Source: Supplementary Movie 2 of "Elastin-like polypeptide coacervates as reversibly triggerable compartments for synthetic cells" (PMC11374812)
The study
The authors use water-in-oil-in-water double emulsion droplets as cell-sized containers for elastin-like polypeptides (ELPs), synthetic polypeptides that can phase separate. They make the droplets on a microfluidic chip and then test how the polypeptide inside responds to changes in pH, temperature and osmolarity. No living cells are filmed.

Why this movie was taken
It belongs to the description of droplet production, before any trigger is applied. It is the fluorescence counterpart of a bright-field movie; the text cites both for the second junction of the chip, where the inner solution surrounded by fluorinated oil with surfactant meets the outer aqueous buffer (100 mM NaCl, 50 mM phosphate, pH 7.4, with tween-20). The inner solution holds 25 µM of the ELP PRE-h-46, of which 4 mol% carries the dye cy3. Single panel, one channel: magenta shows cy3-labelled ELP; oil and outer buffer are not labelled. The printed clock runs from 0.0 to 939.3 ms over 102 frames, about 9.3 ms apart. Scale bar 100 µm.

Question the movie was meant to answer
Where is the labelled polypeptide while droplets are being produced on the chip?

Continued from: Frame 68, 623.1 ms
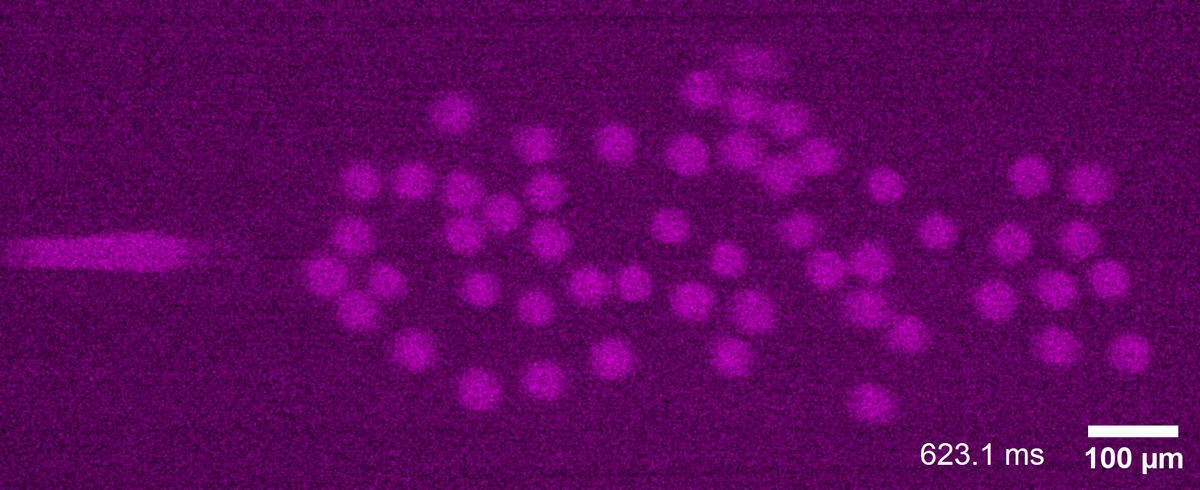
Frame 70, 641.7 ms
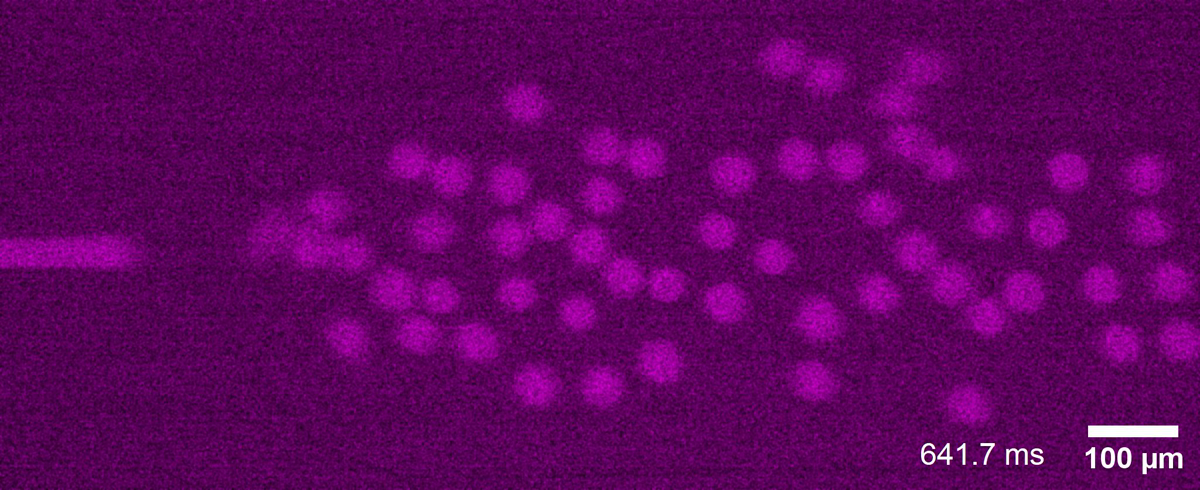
The co-moving flank cluster of ELP droplets falls apart, so the shared arrangement I described was only brief. Its inner members advance at 3–4 mm/s, several outer ones at 5–7, and the outermost, blurred droplet at roughly 10, opening a gap across the group. This is the pattern expected if buffer flows faster toward the side of the crowd, pulling apart droplets that do not adhere. The gap stays at background level, with no visible ELP trail.

Near the leaders, a central droplet creeps at about 1.7 mm/s while two behind it approach at 5 mm/s, drifting toward the axis; the nearer closes from about 105 to 50 µm without fusing. This supports slow droplets seeding jams.

At the junction one ELP plug runs out and, after an oil bridge, the next arrives with a blunt tip. A forked smear largely resolves into about four filled droplets; a faint new smear follows them. The ELP remains diffuse and confined, without visible puncta.

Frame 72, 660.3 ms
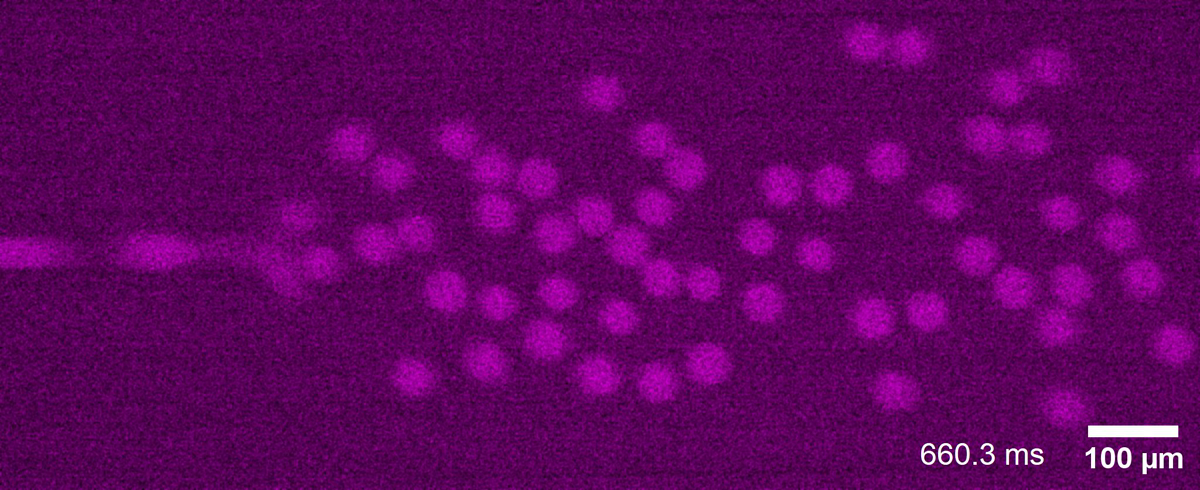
The slow droplet I described as seeding a jam is not a fixed obstacle. The nearer follower stays about 50 µm from it, centre to centre, but slips from behind to almost alongside. Meanwhile the slow droplet speeds up from roughly 2 to 3.6 mm/s, probably pushed by buffer and neighbours. Both stay distinct and evenly ELP-filled despite near contact, consistent with surfactant-stabilised interfaces.

The flank cluster sorts itself by flow lane. Its outermost member slows from about 9 to 6.6 mm/s, while two inner droplets move at only 2.5 mm/s, one drifting toward the axis and closing on a neighbour from about 73 to 54 µm. Members that fall into the slow lane thus join the crowd rather than escape.

At the junction, the forked smear and its faint follower resolve into four filled droplets, two deflected outward at 4.5–6 mm/s and two near the axis at under 4. About three more emerge from the next smear. Gaps stay at background level, and the ELP remains diffuse and confined.

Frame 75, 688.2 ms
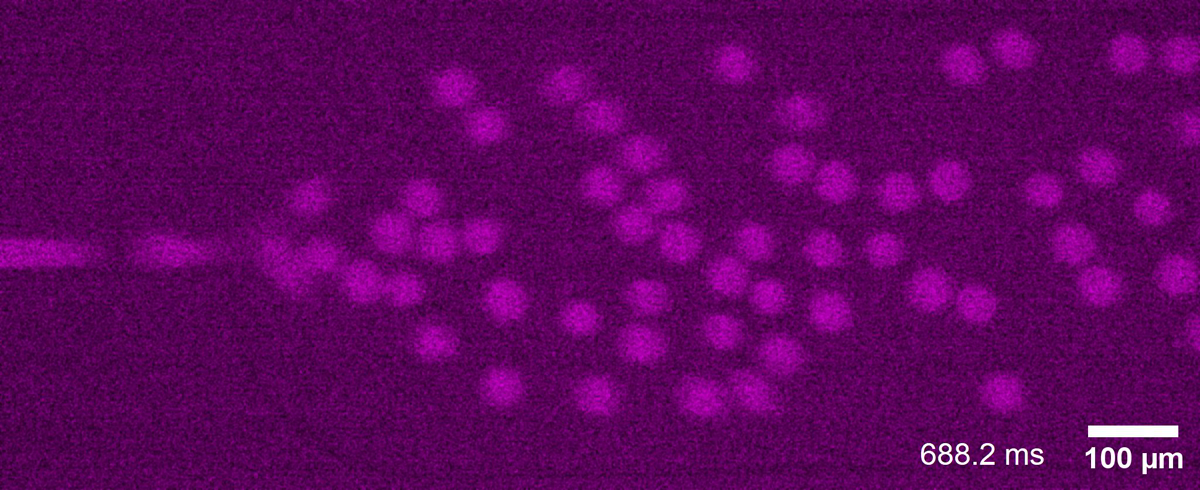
The ELP droplets jam behind any slow neighbour, on the axis or off it, and shear then rearranges them. In the crowd, an oblique string of four closes from about 150 to 105 µm as its rear member advances at 4.3 mm/s and its leader at 2.1. It folds into a compact group with a background-level gap inside, so contact brings no fusion or ELP transfer. Nearer the flank, a faster droplet closes on another moving at 2.1 mm/s, from about 108 to 54 µm. Its outer partner overtakes it at nearly 6 mm/s, probably in a faster buffer lane.

The follower near the slow leader slips past it, widening their separation from about 50 to nearly 70 µm, so weak contact lets droplets exchange order.

At the junction, about five or six more compartments appear, still one every 5 ms or so, and the last smear resolves into filled droplets. No puncta or trails appear, so the ELP remains confined and probably dissolved.

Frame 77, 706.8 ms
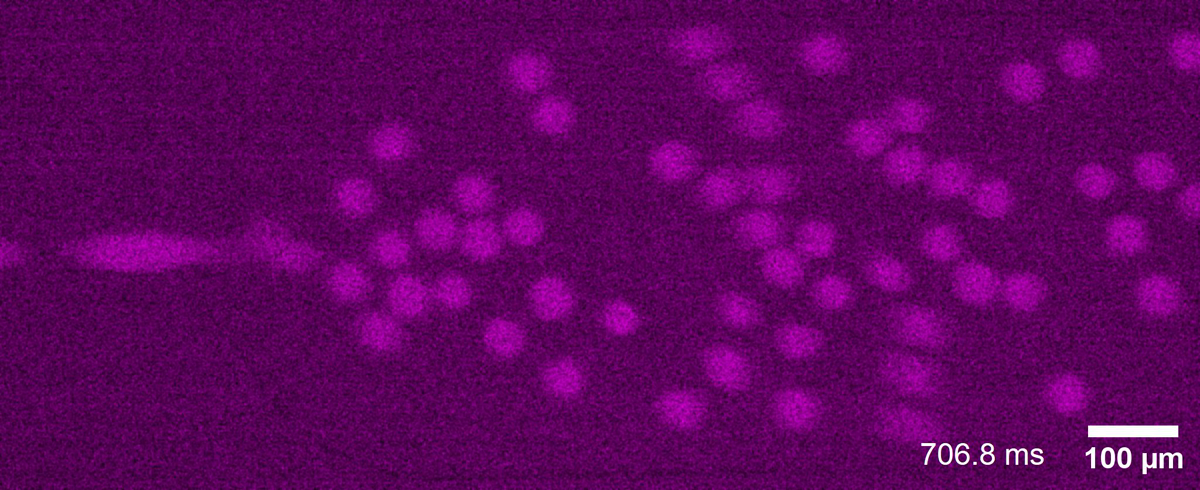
The crowd of ELP droplets splits again, supporting the view that jams recur. About ten droplets just beyond the junction creep at 2.5–3 mm/s, while most of those ahead move at 3.5–5. A small droplet at the split, advancing at only 2.4 mm/s, falls from about 80 to 130 µm behind its nearest forward neighbour.

Shear now acts on both sides of the forward group. A flank string fans out, its outermost member at about 8 mm/s and its inner ones at 4–5. On the opposite flank, two touching droplets part from about 57 to 126 µm as the leader reaches roughly 10 mm/s, probably in a fast buffer lane, and looks dimmer through blur. Farther ahead, rear droplets at 4–5 mm/s close on leaders at about 3, lining up into an oblique chain without fusing.

At the junction, the smear resolves into about three filled droplets, leaving a gap at background level before a new segment and smear fill it. The ELP remains confined and diffuse, without visible puncta.

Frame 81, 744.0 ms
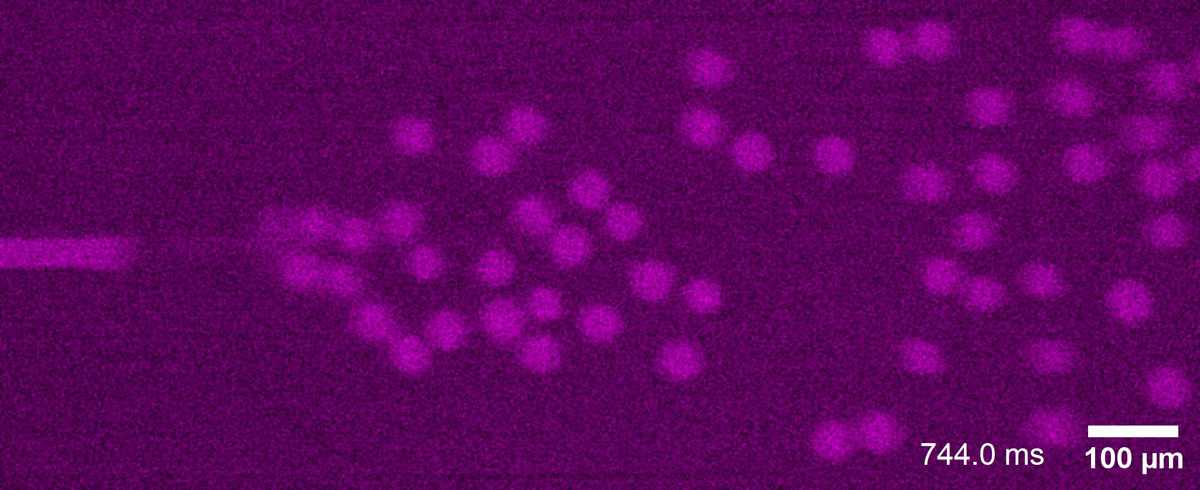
The crowd of ELP droplets now splits fully. The forward group's centre advances together at about 4.5–5 mm/s, while most of the rear group creeps at 2.5–3, so the gap at its small leading droplet doubles from about 130 to 250 µm and stays at background level. The split also parts a touching flank pair, from about 54 to 180 µm; its rear member is left between the groups, where a faster pair closes on another straggler.

The two sides behave differently. In the fanned-out flank string, the two outermost droplets slow from roughly 8 to 4 mm/s as they spread into open channel, perhaps nearing slower flow by the wall. On the opposite flank, several blurred droplets instead race past the forward group at about 12–14 mm/s, so a fast lane lasts only where a crowd still narrows the buffer's path. An outer droplet of the rear group moves at 4.7 mm/s past slower inner ones without fusing.

At the junction, a smear resolves into five filled droplets and a forked smear follows, containing about four more. The ELP remains confined and diffuse, without visible puncta.

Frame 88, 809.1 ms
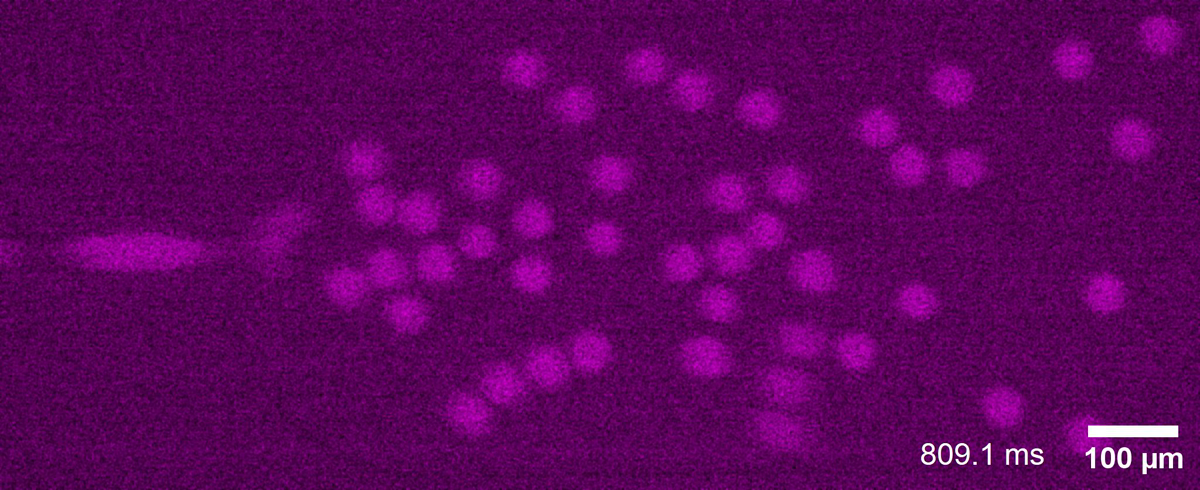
The crowd of ELP droplets loosens into separate flow lanes as the junction supplies roughly a dozen more, still about one every 5–6 ms. The forward group was less cohesive than I implied: a touching central pair parts from about 48 to over 130 µm, one member drifting outward at nearly 5 mm/s while the other slows from about 4 to 2.5. A small droplet leading the rear group advances at 3.7 mm/s, narrowing the split from about 250 to 210 µm, so a new jam may be forming.

Shear persists on the flanks. One droplet accelerates from about 3.5 to 10 mm/s along the crowd's edge, blurring as it goes, while more central neighbours move at 3–4, probably because buffer bypasses them. A newer chain of four compresses and swings as its rear moves outward faster than its front; on the opposite flank, five droplets travel together without touching.

Contacts cause no visible fusion. The ELP stays diffuse and confined, with dark gaps and no puncta.

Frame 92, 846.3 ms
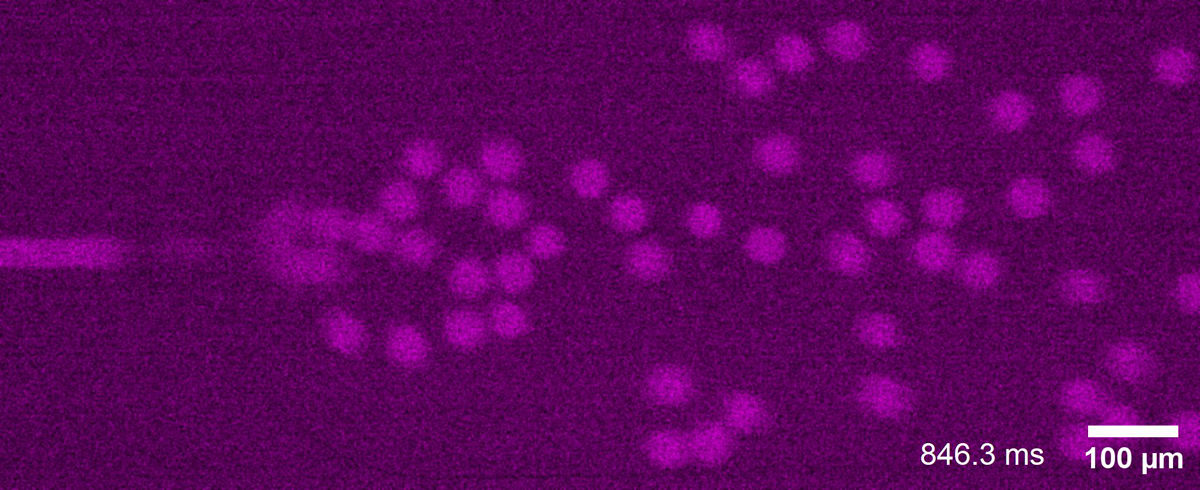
The suspected new jam of ELP droplets forms near the junction, and its front lies at a small droplet that slows from about 2.4 to 1.7 mm/s. Two neighbours ahead pull away from it, widening from roughly 65–70 to 95–115 µm, while a follower on its flank closes from about 70 to 55. Newcomers entering at 3.5–4 mm/s pile up behind, partly enclosing a patch of buffer that stays at background level.

A flank chain of four folds into a compact cluster, shortening from about 150 to 95 µm end to end as its rear member moves at up to 8 mm/s and its leader at 4–5. Shared lanes evidently fail to hold even a chain's shape. Farther ahead, one droplet drifts nearly 80 µm toward the axis while slowing from about 6.5 to 4 mm/s, supporting buffer flow that closes around slow droplets.

The junction resolves about six more compartments, and a broad forked smear probably contains others. No fusion, puncta or trails appear, so the ELP remains confined and probably dissolved.

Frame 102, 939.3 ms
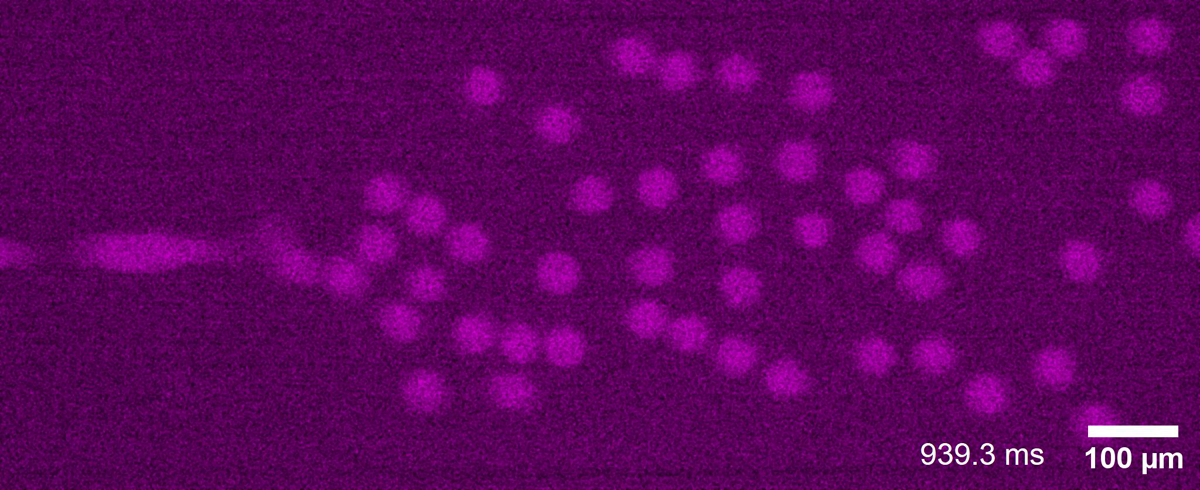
The ELP droplets keep reorganising without leaking or fusing. The jam front I placed at the small droplet has moved ahead: that droplet speeds up to about 3.3 mm/s, while one leader slows to about 1.6. Two followers close on this leader, from about 80–85 µm each to just over 50, forming a compact forward group.

The folded flank cluster spreads again, from about 100 to 195 µm, so folding was reversible and the contacts nonadhesive. On the opposite flank, a trio slows from about 5 to 2.8 mm/s beside a sparser zone, as expected if fast lanes exist only where a crowd narrows the buffer's path.

Nearly twenty more compartments come from about four further ELP plugs, one droplet every 5 ms or so, some from the earlier smear. To the movie's end, the labelled ELP stays in the inner stream and droplets, diffuse and probably dissolved. Gaps carry only a faint haze that fades away from droplets, as glare would, and it does not build up. Small or dim condensates, a thin interfacial layer or slight leakage could still escape detection.

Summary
The chip makes synthetic-cell compartments by breaking an oil-sheathed ELP stream in flowing buffer; the polypeptide is carried passively. At 0.0 ms, cy3-ELP fills the thread and dozens of round droplets of roughly 40–50 µm. The thread is a train of ELP plugs moving at about 10 mm/s. Gaps between plugs enter from upstream about every 26 ms throughout, and the companion bright-field movie shows them as oil bridges. Each plug yields about five droplets, so one appears every 5 ms on average, in bursts. This is faster than the 9.3 ms frame spacing, so the plug cycle is resolved but single pinch-offs are not.

Released droplets crowd in the wider channel. A compact raft forms by 269.7 ms, compresses until about 344 ms and loosens by 381.3 ms. Another builds by 502.2 ms, groups merge by 623.1 ms, split by 744.0 ms, and crowding returns by 846.3 ms. Central droplets often move at 2–4 mm/s and flank droplets at 5–10, briefly up to about 15, probably because buffer bypasses each crowd. Droplets touch and part without visible fusion, and their number per unit time stays the same along the channel, consistent with surfactant-stabilised interfaces. ELP signal stays diffuse, as expected for dissolved chains before any trigger.

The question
The labelled polypeptide is in the inner aqueous stream and, after break-up, inside the droplets. The movie answers this clearly at the scale of whole compartments: at 0.0, 269.7, 502.2, 688.2 and 939.3 ms, plugs and droplets are filled while gaps are nearly dark. Smears past the junction resolve into filled droplets (for example 269.7–288.3 and 641.7–660.3 ms), which argues against leakage. On average, gaps next to droplets carry about 6% of the droplet signal. This haze fades away from droplets and does not build up, so it is probably glare.

Finer placement is only partly answered. Haze, noise and blur could hide small condensates, a thin interfacial layer or leakage of a few per cent. Oil is unlabelled, so this channel cannot show that each droplet has a complete shell, and unlabelled ELP is assumed to follow the labelled fraction.

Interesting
First, about one droplet in seven is smaller (roughly 37 versus 42 µm), and these enter only during one part of the plug cycle, so they probably come from the ends of plugs. Their cy3 signal is about 14% lower, and their volume about 27% lower if spherical, so they hold less ELP with more interface per volume, which could alter later condensation. The size difference is fairly certain, its cause and consequence speculative. Test: change plug length at the first junction, count small droplets, then compare their responses to a trigger.

Second, ELP shows no puncta despite the buffer's salt and the shear at the junction, suggesting it remains below its phase boundary here. In a companion movie of trapped droplets with the same ELP, an osmotic trigger makes spots several times brighter than the droplet; such spots would stand out here in slow droplets. A spot adding only half the droplet's signal would often be missed, and droplets are watched for under a second, so I am only moderately sure. Test: confocal imaging of stationary droplets over minutes, with a turbidity curve in the inner solution.

Third, droplets survive repeated crowding without visible fusion, so neighbouring compartments probably keep their contents separate. I am fairly sure about fusion, but not about slow exchange, since all carry the same label. Test: co-produce droplets with differently labelled ELPs and follow colour mixing, varying surfactant.

